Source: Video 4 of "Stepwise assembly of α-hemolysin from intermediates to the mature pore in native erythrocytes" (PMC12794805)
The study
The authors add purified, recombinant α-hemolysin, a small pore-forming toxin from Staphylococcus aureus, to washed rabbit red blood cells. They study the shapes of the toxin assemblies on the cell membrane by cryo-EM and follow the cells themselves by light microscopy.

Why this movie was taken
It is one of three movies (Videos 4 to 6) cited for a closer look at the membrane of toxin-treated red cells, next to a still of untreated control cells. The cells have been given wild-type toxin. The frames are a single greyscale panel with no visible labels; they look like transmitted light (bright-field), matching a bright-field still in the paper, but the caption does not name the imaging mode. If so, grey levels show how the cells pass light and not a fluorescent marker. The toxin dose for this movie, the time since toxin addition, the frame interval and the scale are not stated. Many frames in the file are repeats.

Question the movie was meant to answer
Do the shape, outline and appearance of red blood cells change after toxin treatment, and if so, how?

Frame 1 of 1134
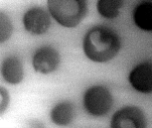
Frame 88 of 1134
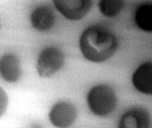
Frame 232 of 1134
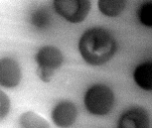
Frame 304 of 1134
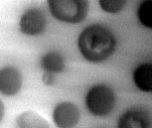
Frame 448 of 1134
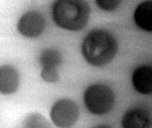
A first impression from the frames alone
A hollow becomes a projection: folded cells may turn their dimple outward as they round. Seen: the cupped cell's pale hollow narrows to a slit (582-649), moves to the rim (703-847), pinches into a paler lobe (938-991), opens to the edge as a hook (1002-1067) and ends as a small dark knob on a rounded body (1099-1132). The neighbouring disc follows a similar route: central hollow, mottled pale area (744-841), hollow open at the edge with a hooked projection (905-991), then a rounder outline with a shallow notch. The lost two-part cell also began with a pale patch that moved to a corner and became a lobe. Established: adding area to the outer leaflet favours outward bending, and calcium entry can loosen membrane from spectrin. Inference: the old dimple may be where surplus membrane gathers and is pushed out, so each lobe would be the fate of a dimple and not a new bleb. Rotation explains single steps but less easily the same order in two or three cells. The drive by toxin is a guess.

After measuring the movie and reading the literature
Some toxin-treated red cells protrude beside their hollow
In 2 clearly measured cup-shaped red blood cells given a bacterial pore-forming toxin, and late in a third, an outward lobe appears at or beside the mouth of the old hollow, but the movies do not show the hollow turning inside out or that the toxin is the cause.

Two decisive tests cannot be run here: volume imaging, which would separate tilting, lip folding and eversion, and untreated time-lapse, which would test whether the toxin is the cause. The only bright-field control is a still.

Within that limit the observation is real. In Video 4 the cupped cell's hollow narrows to a slit that moves from 0.11 to 1.02 core radii between frames 577 and 1009. A lobe then grows at 84-99°, within about 25° of the slit, and is present in all 120 measured frames from 895 at three thresholds. In Video 6 the mouth spot stays at -46° to -56° while a lobe rises from 0.3% to 11-12% of core area at -19° to -32°. In Video 5 a lobe appears on the mouth side only at 1068-1099. The cut disc and the two-part cell in Video 4 agree by eye only. Two round neighbours without a hollow form no lobe.

So 2 of 6 followed cells are clear, 3 weaker, and 1 speaks against: the lower-right cup in Video 4 rounds with no lobe in view, though the field edge cuts it. Other results also go against a simple story. Before frame 577 the Video 4 hollow crossed the cell face, and its core narrowed before the lobe grew, both as turning would give. The Video 6 spot never reaches the edge (0.47-0.68 radii) and its lobe lies 20-30° beside it. That lobe is later withdrawn to 0.1-0.3%. Video 5 shows an earlier bump near -63°, off the mouth centre.

The first reader's interpretation is partly supported. Location is supported for the two measured cells. Turning the dimple outward is not: the slit remains inside the Video 4 lobe at 915-991, which then opens as a hook and condenses to a knob. That suggests folded lip or wall squeezed out as the cell rounds, but this is inference from a single plane. Tilt probably explains much of the hollow's early movement, not the waist, hook or knob.

The source paper reports protrusions as protective blebs and shows endpoint shapes, including a groove at the base of one projection, without relating them to a cup. The nearest opened work is the saponin series from cup to sphere, followed by shape change under E. coli hemolysin and edge eversion in lysed ghosts. None read places a lobe at the old mouth; older closed literature was not reachable. What is left is a modest, testable link seen in few cells.

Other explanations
1. Tilt of a fixed cup. For: explains a central hollow moving to the rim; the V4 hollow crossed the cell face before 577 and the core narrowed before the lobe; V5 41-640 looks like a cup side-on. Against: a fixed cup does not give waist, hook and knob; in V6 the lobe grows while mouth angle is nearly steady. Very likely part of the early movement; 0.2 as the whole.
2. Independent bleb near the dimple by chance. For: the authors' bleb view; V5's bump at -63°. Against: slit-to-lobe continuity in V4; 0 of 2 round neighbours. With two clear cells chance is not excluded. 0.2.
3. True eversion of the dimple floor. For: location. Against: slit inside the lobe, then an open hook. Untested in 3D. 0.15.
4. Pre-existing lobe turned into view. For: small V4 bump at 577-700 at the loosest threshold. Against: V6 thin spikes enlarge. 0.1.
5. Not toxin-specific (light, glass contact, ageing). Not excluded; the only bright-field control is a still. This concerns cause and is compatible with the main explanation.
6. Focus or segmentation artefact. Lobe survives three thresholds in V4 and V6; round cells flat. Under 0.05.

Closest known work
Nearest opened for the shape route: PMC11854928 (passages). Saponin takes red cells to echinocyte, stomatocyte, stomato-spherocyte and spherocyte forms with hemolysis and microvesicles. Same: cup to sphere under a lytic agent. Differs: populations at different concentrations; no single cell followed and no lobe located at the hollow in the passages read.
PMC12794805 (source, opened): same cells and protrusions; site of origin not described.
PMC8778525 (passages): E. coli HlyA; slight volume fall then swelling with shape transitions by light microscopy. Its supplementary video, which could show something similar, was not available.
PMC4233320 (passages): curling, buckling and eversion of lysed ghosts; needs an open lysis hole.
Not opened, abstracts only: PMC3705273 (HlyA shrinkage), PMC3931818 (streptolysin O shedding in nucleated cells).
Left as new: following single cells and placing the lobe at/beside the old cup mouth, in 2 clear cells.

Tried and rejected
First segmentation merged cup and disc and lost frames; a second crashed; fixed thresholds drew wide contours on V5/V6. Replaced by per-frame thresholds, a bright-spot track and a three-threshold test.
Integrated darkness as hemoglobin proxy dropped: V6 saturates to black, background shifts.
Early high edge/R in V5/V6 is the open cup mouth, and V4 values near 129-220 are the mask opening at the pale rim; neither counted as lobes.
V5's late lobe was nearly missed in a check (0.01, a mixed window) but is present in 16 of 16 frames at 1068-1099; it stays weak because it is brief and the earlier -63° bump does not fit.
Nine searches found no dimple-to-lobe report; older closed literature was not reachable, so 'not found' is weak evidence of absence.

